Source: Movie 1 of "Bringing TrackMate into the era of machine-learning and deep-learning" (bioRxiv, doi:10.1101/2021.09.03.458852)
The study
The authors present a new version of TrackMate, a Fiji plugin for tracking objects in microscopy images. It adds machine- and deep-learning detectors that outline objects as well as locating them, and is tried on many kinds of bio-imaging data.

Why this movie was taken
It is an example of tracking fluorescent nuclei in collectively migrating human breast cancer cells (MCF10DCIS.com). DNA is labelled with SiR-DNA (grey), so nuclei are bright. Spinning-disk confocal recording; no drug or genetic treatment is mentioned. Left panel: raw SiR-DNA signal. Right panel: the same field with outlines of nuclei detected by a custom StarDist model loaded in TrackMate, and their local tracks (lines showing a limited stretch of each path, which may include later positions). Colours indicate track identity only, not speed or signal. The printed clock runs from 00:00 to 14:10 over 86 frames, read here as hours:minutes, about 10 min per frame (units not printed). Scale bar 250 µm.

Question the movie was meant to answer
How do the nuclei move over the recording, and how well do the automatic outlines and tracks follow individual nuclei?

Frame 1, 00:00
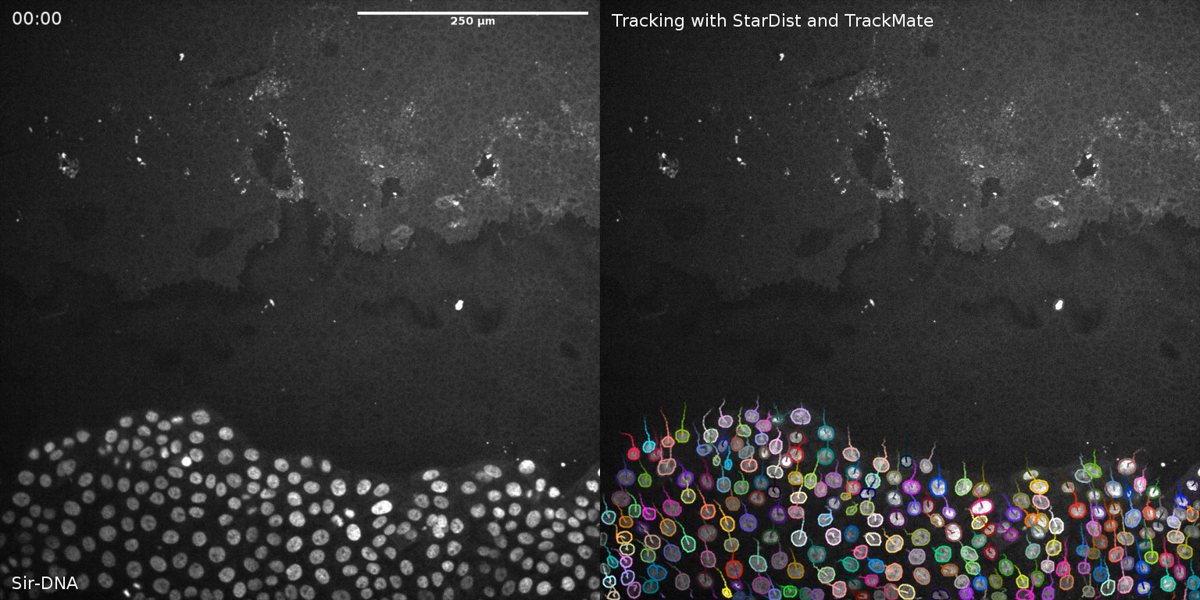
A sheet of MCF10DCIS.com breast cancer cells borders open substrate, a layout that lets the cells migrate collectively into free space. SiR-DNA binds their DNA, so each bright oval is one nucleus and stands in for a cell whose cytoplasm, protrusions and junctions are unlabelled. In epithelial sheets generally, edge cells extend actin-driven lamellipodia and pull on the substrate, while cadherin junctions pass force to the followers, which also crawl actively. The movie asks how far that motion is coordinated across rows, and whether StarDist and TrackMate can keep crowded, similar nuclei apart.

At 00:00 the sheet is dense and continuous, with one broad stretch of the front bulging ahead of its neighbours. It is already proliferating: a bright chromatin plate lies at the bulge's crest, and bright paired bars, consistent with anaphase, lie inside the bulge and deeper. One round, intensely bright nucleus in the bulge has the compactness of mitotic or dying chromatin, which a single frame cannot separate. The ground ahead holds no recognisable nuclei; its patchy film and bright specks are probably residue and debris.

No movement can be seen in a single frame, but the tracks drawn here must contain later positions. Most point into the gap, including those several rows back, while some deeper ones bend sideways, so followers appear set to advance too. Nearly every nucleus is outlined separately, and the debris is ignored.

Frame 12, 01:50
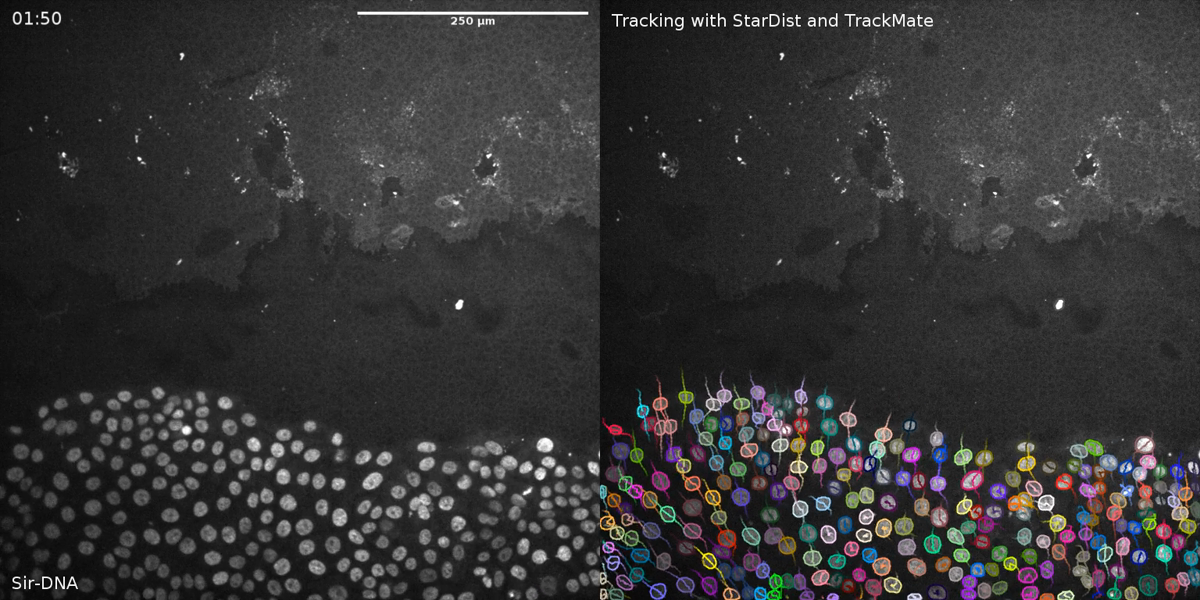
The sheet is now advancing as a connected body, and cells at its very edge divide while it moves. At the bulge's crest, the chromatin plate seen at 00:00 parts into two by about 00:30. The large nucleus beside it condenses at 00:10, becomes a plate at 00:20-00:30, and is a parted pair by 00:40-00:50, consistent with metaphase and anaphase. All four daughters stay in the front rows, so dividing does not cost a cell its place at the edge. The tracker follows these chromosomes imperfectly: one daughter of the second cell is given the first cell's track identity, so three nuclei share a lineage that should hold two.

Most front nuclei move about 25-35 µm into the gap, roughly 14-18 µm per hour, without an obvious pause. Nuclei at the crest gain about 26-28 µm and many on the slope beside it 33-39 µm, so the hollow is catching up and the bulge's lead shrinks. No nucleus breaks away and no holes open, so followers keep pace, probably by crawling themselves while junctions hold them together.

Tracks near the edge run nearly straight into the gap, whereas deeper nuclei on the bulge side travel obliquely in parallel, probably reflecting mechanical coupling between neighbours. The forward tracks drawn at 00:00 have been borne out.

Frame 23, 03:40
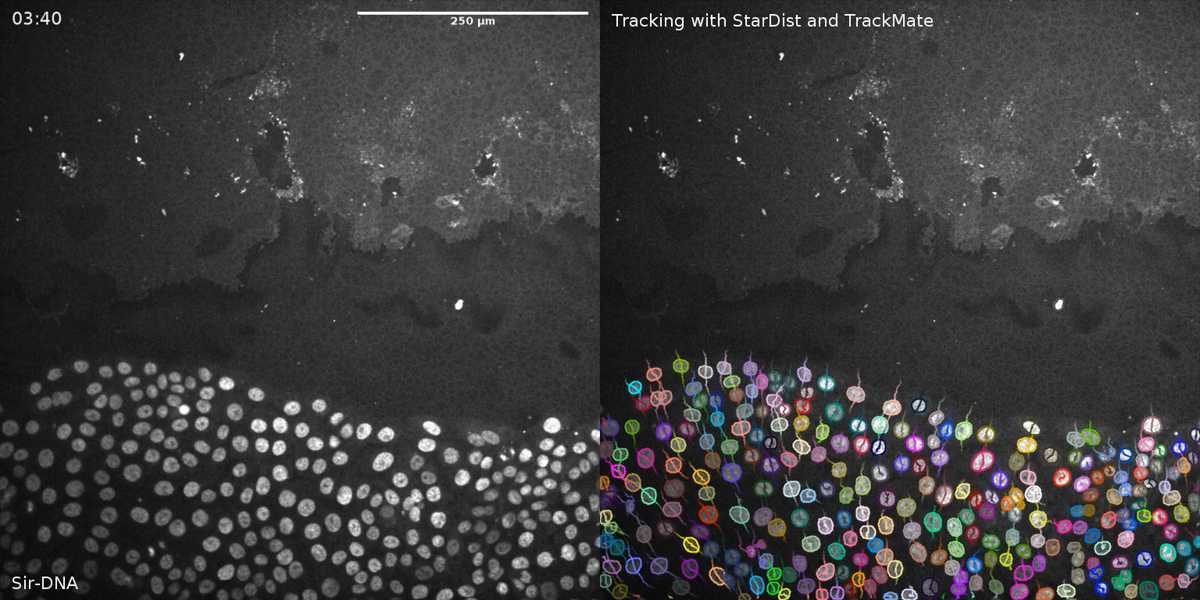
The sheet is still advancing as one connected body, but its stretches no longer move equally. Nuclei on the far side of the bulge move about 25-35 µm between 01:50 and 03:40 (roughly 14-19 µm per hour), whereas those on the flatter front move about 11-26 µm, a crowded pair there among the slowest. The bulge therefore gains some ground, probably because its edge cells pull harder or are better supplied by followers; the DNA label cannot separate these. Its front nuclei also fan out, those on its two sides drifting in opposite directions as they advance, as expected if cells spread into free space on a curved edge. Deeper nuclei keep streaming obliquely toward the bulge and may be feeding it.

Cells behind the flatter front are dividing meanwhile. A metaphase-like plate a few rows back at 01:50 becomes two nuclei by about 02:10. Nearer the edge, a second-row nucleus condenses by 03:10, forms a plate at 03:20-03:30 and parts at 03:40, consistent with anaphase. The tracker gives each pair one identity.

The intensely bright round nucleus inside the bulge stays compact throughout while moving with its neighbours. It has now lasted since 00:00, which fits a dying or dead cell better than a normal mitosis, though this is a guess.

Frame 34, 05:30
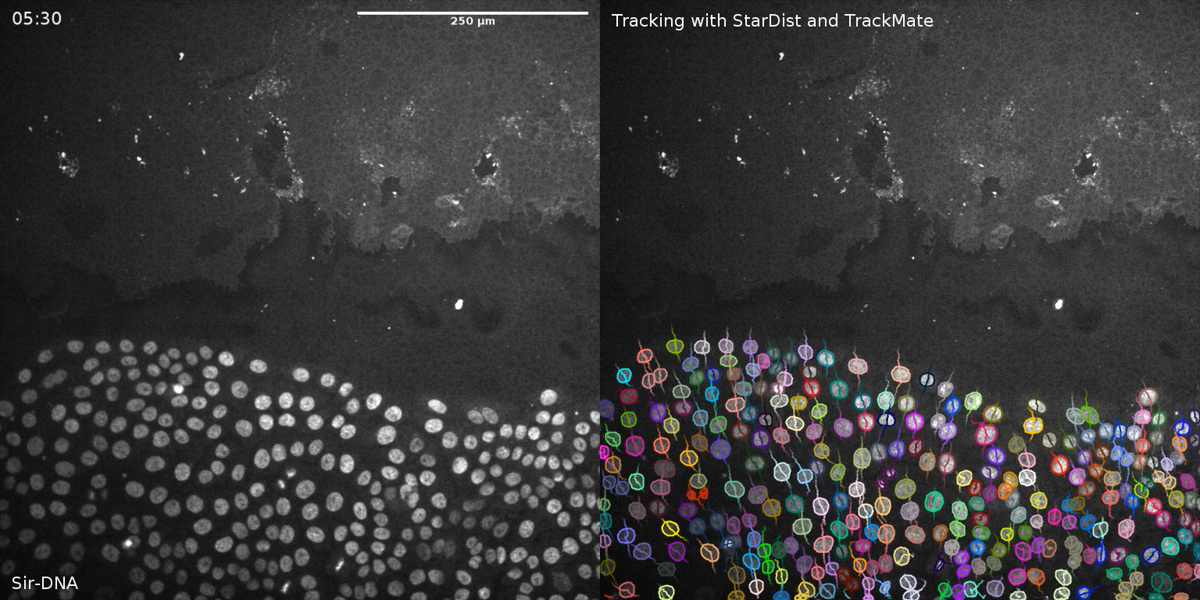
The sheet keeps advancing intact, and cells inside it go on dividing. Several rows behind the front, one nucleus condenses at 04:40-04:50, forms a plate by 05:00-05:10 and parts into two bright chromatin masses at about 05:20. A second, deeper on the bulge side, is a plate at about 05:00 and a close pair by 05:20-05:30. Behind the flatter front a third condenses at 04:40 and parts by about 05:10. These sequences within tens of minutes fit prometaphase, metaphase and anaphase. Narrow bright nuclei near the rear at 05:30 may be further metaphase plates seen edge-on. Divisions add cells, but individual nuclei keep travelling forward, so the advance still looks migratory.

The bulge is no longer clearly gaining ground: its crest moves about 22-27 µm, whereas nuclei on its sloping flank move about 27-36 µm. The earlier lead was therefore probably a local fluctuation in speed.

The compact bright nucleus inside the bulge persists without dividing, which strengthens the case against a normal mitosis, though arrest remains possible.

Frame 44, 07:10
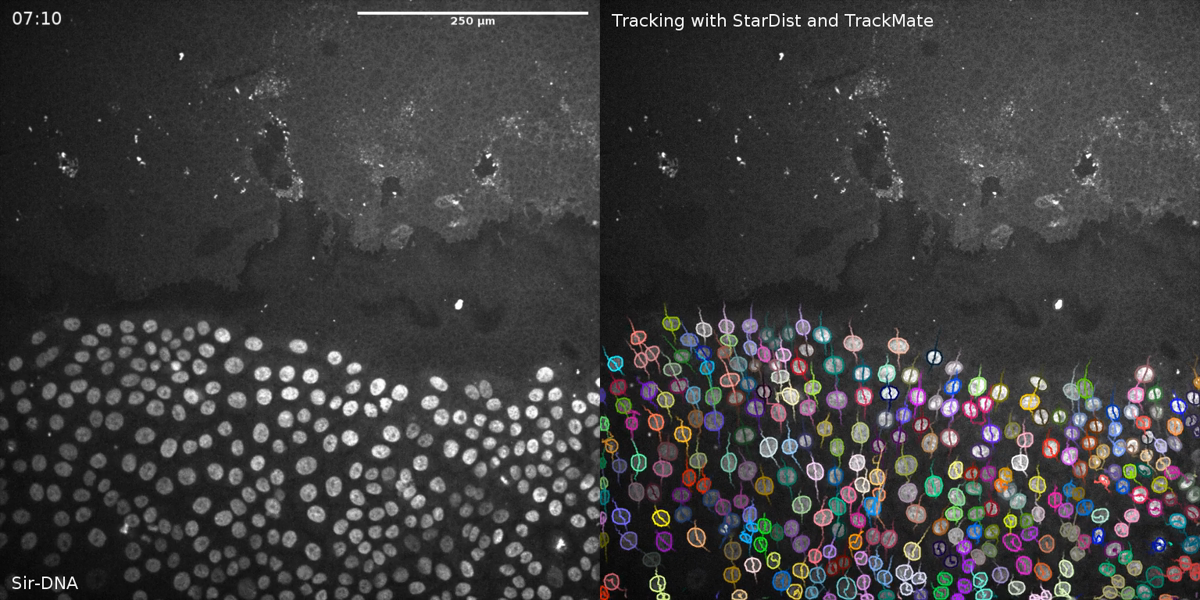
The sheet keeps its steady, connected advance while one cell just behind the flatter front divides and another, in the bulge, apparently dies. The dividing cell's large nucleus condenses into a ring at 05:50, narrows to a plate at 06:00-06:10 and parts at 06:20-06:30, consistent with prometaphase, metaphase and anaphase. By 07:10 its two chromatin masses are larger but still irregular, lying close together roughly parallel to the margin as nuclei re-form. Both keep the mother's track identity. Their neighbours keep moving and no gap opens, suggesting that junctions tolerate mitotic rounding.

In the bulge, a nucleus close behind the compact bright one shrinks and brightens at 05:50-06:00, is a small blurred ball at 06:10 and is gone from the focal plane by 06:30. No plate or pair appears and neighbours close over the spot, so death with extrusion is more likely than division. A blurred bright patch then shows over nearby nuclei by 07:00, perhaps its remains.

The compact nucleus itself dims somewhat but is still there and still brighter than its neighbours, so it has neither divided nor been cleared.

Front nuclei mostly gain about 20-30 µm, roughly 12-18 µm per hour, with crest, flank and flatter front overlapping, so the front now moves largely as a unit.

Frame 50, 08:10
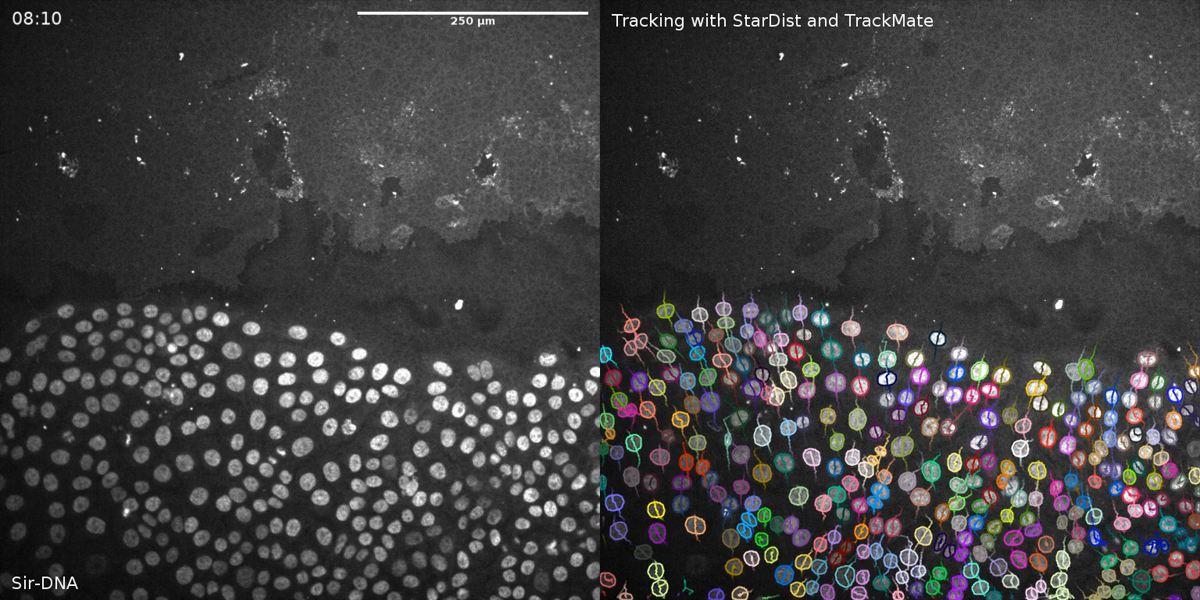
The sheet keeps advancing as one connected body, and another follower divides deep inside it. Several rows behind the bulge's sloping flank, a nucleus brightens at about 07:20 and narrows to a plate by 07:30-07:50, which fits chromosomes aligned at metaphase. It parts into two slim masses at about 08:00, and by 08:10 these are a close pair, consistent with anaphase and early exit from mitosis. The tracker carries the mother's identity to both halves, although their outlines are small and irregular. Nuclei around them keep moving toward the gap.

Front nuclei on crest, flank and flatter front mostly gain roughly 14-20 µm in this hour, so pace is still shared along the margin.

Behind the bulge crest, irregular bright fragments become conspicuous from about 07:20-07:40, clustered against a nucleus that stays intact. They are probably the remains of the cell that shrank and left focus near there at about 06:10, now settled on or taken up by a neighbour, although the link passes out of focus. They do not come from the compact bright nucleus, which stays whole a short way ahead. Outlines are less dependable around the fragments, and no lasting hole opens.

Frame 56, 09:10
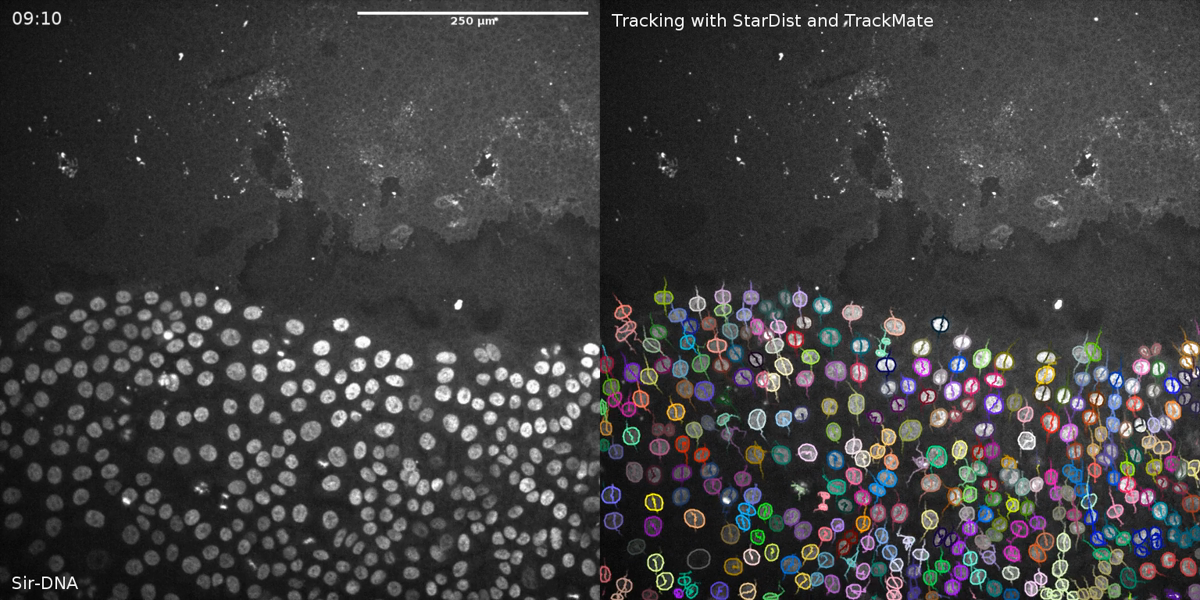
The sheet is advancing intact while several of its cells divide at once, including cells at or just behind the front. A second-row nucleus behind a large front nucleus on the flank contracts to a small bright mass by 08:40 and is two slim masses by 09:10, consistent with metaphase then anaphase. On the flatter front, an edge nucleus condenses by about 08:20, is a plate at 08:30-08:40 and a side-by-side pair by 08:50. Deep behind the bulge, bright plates part into parallel bars by 09:10. Edge position evidently does not stop cells from dividing, as the crest already showed early on, and the pairs are carried as shared tracks, although their outlines are ragged.

Crest nuclei mostly gain about 12-15 µm and those on the flatter front about 9-18 µm, so the typical pace is similar along the margin, roughly 14 µm per hour, although individuals differ. The large nucleus ahead of the dividing second-row cell moves only about 5-6 µm. Reduced pushing or altered tension from a rounding neighbour might contribute, but one case cannot show this.

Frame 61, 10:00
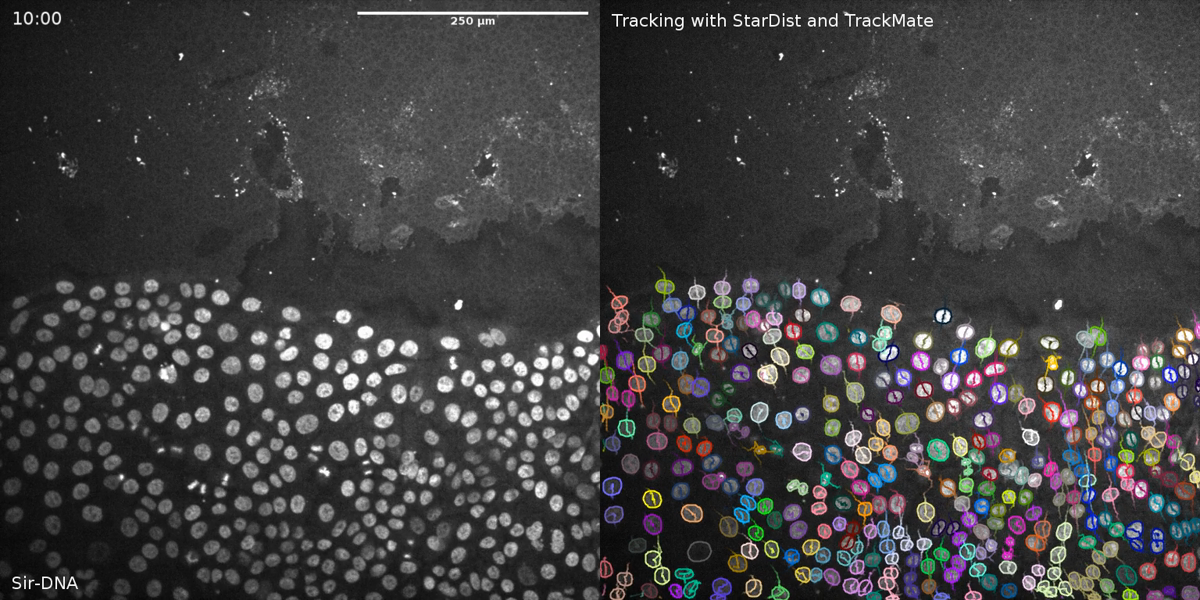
The sheet keeps advancing intact while more of its cells enter and leave mitosis, including another close behind the edge. On the flatter front, a large second-row nucleus condenses between about 09:40 and 10:00 and is a narrow bright mass by 10:00, consistent with prometaphase then metaphase, although no separation is visible yet. Behind the bulge, several small bright masses lie in close pairs by 10:00, probably new anaphases.

The two chromatin masses that had separated behind the large flank nucleus remain behind it and move forward. That front nucleus now gains about 12-14 µm in 50 minutes, up from about 6 µm in the preceding hour. Its recovery fits a brief slowing during its neighbour's rounding, but ordinary speed fluctuation explains it equally well.

Crest nuclei gain about 7-13 µm and the flatter front mostly about 9-16 µm, so the crest no longer leads in pace and the bulge is slowly flattening. Bright fragments persist behind the crest without a lasting hole opening, so the probable cell death has not visibly disrupted the sheet.

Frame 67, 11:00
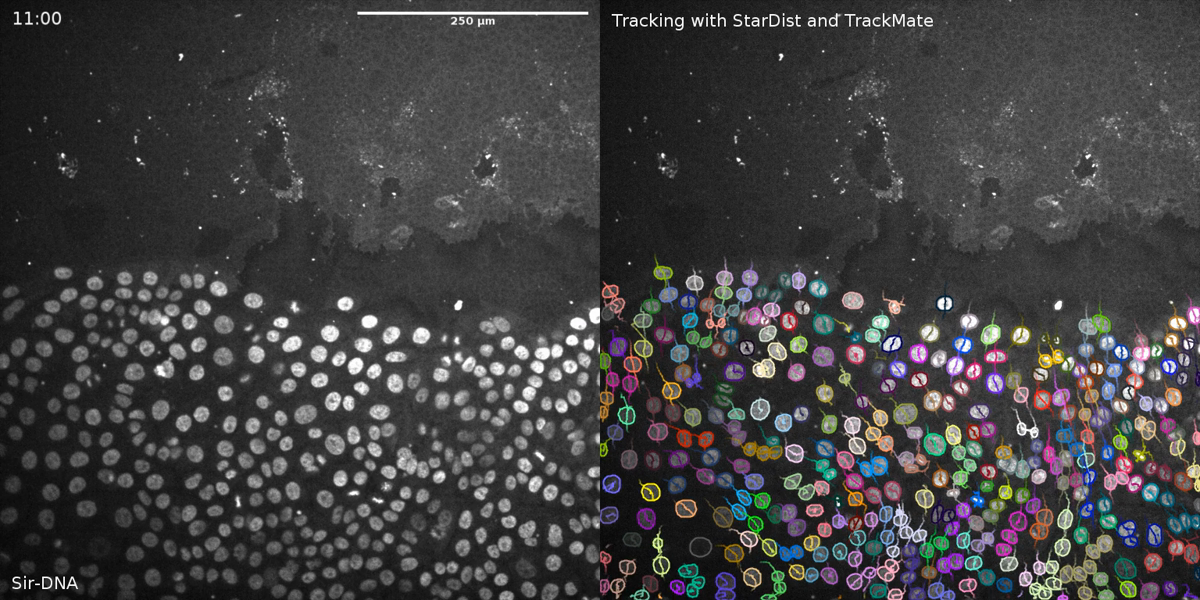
The sheet keeps moving into the gap while cells at its leading edge divide. On the flatter front, the second-row nucleus that had condensed by 10:00 parts into two side-by-side masses at about 10:30, under one track identity and roughly parallel to the margin. The edge nucleus just ahead of it condenses at 10:10-10:20, is a plate at about 10:30-10:50 and is a separated pair at 11:00, so mother and follower divide within half an hour of each other in the same file of cells. On the flank, the large front nucleus whose slowing I tentatively linked to its dividing neighbour itself condenses by 10:50-11:00. Its own approach to division is therefore another possible reason for that slowing, although it recovered speed in between. Two more cells a few rows behind the flank and shoulder condense, one already parting at about 10:50.

Crest nuclei mostly gain 8-13 µm and many on the flatter front about 11-18 µm, while another large flank nucleus gains only about 4 µm. Pace thus varies between neighbours, yet no lasting hole opens, so the sheet appears to absorb these divisions while migrating.

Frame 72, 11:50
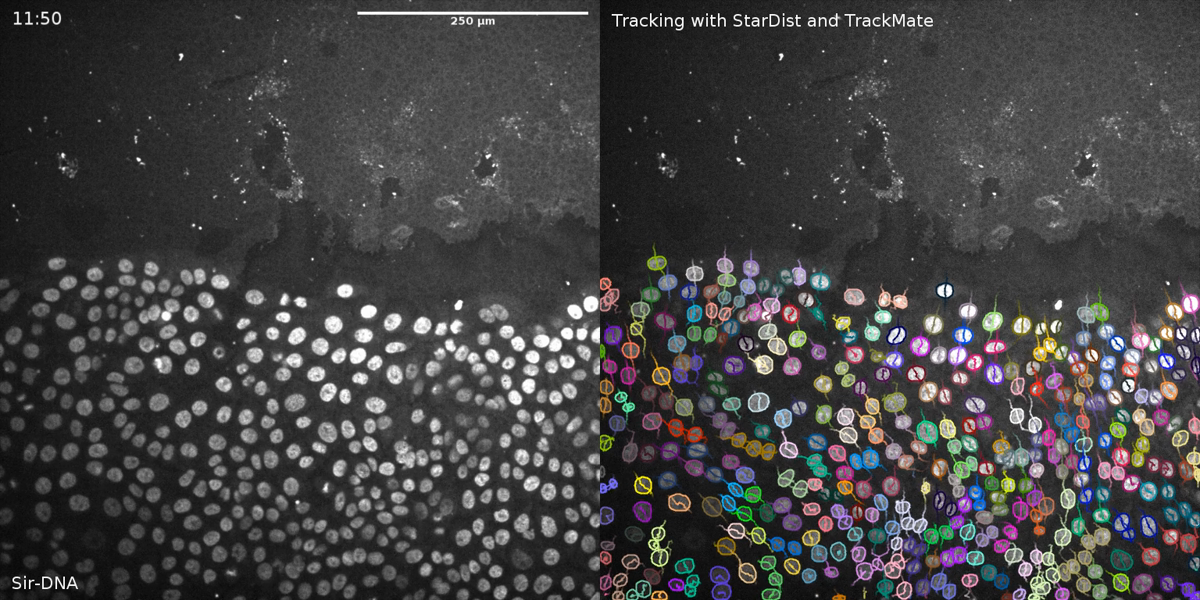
The sheet keeps migrating intact while cells at its margin complete division. The large front nucleus on the flank, condensed at 11:00, narrows to a plate at 11:10, parts at about 11:20-11:30, and by 11:50 is two small nuclei lying side by side along the margin under one track identity. The front stays continuous around them, so the new pair appears to remain part of the leading edge.

On the flatter front, the edge pair that had parted at 11:00 grows and moves forward as two irregular young nuclei, consistent with nuclear re-formation, and both keep the mother's identity. A cell just behind the shoulder likewise passes from plate to pair by about 11:10, and deeper behind the bulge several condensed masses part into close pairs, supporting the earlier metaphase reading.

Crest nuclei gain about 4-14 µm and most on the flatter front about 11-15 µm, but the slow large flank nucleus gains only about 4 µm. That nucleus shows no condensation, so its slowness need not mean approaching mitosis; uneven traction or local tension could explain it.

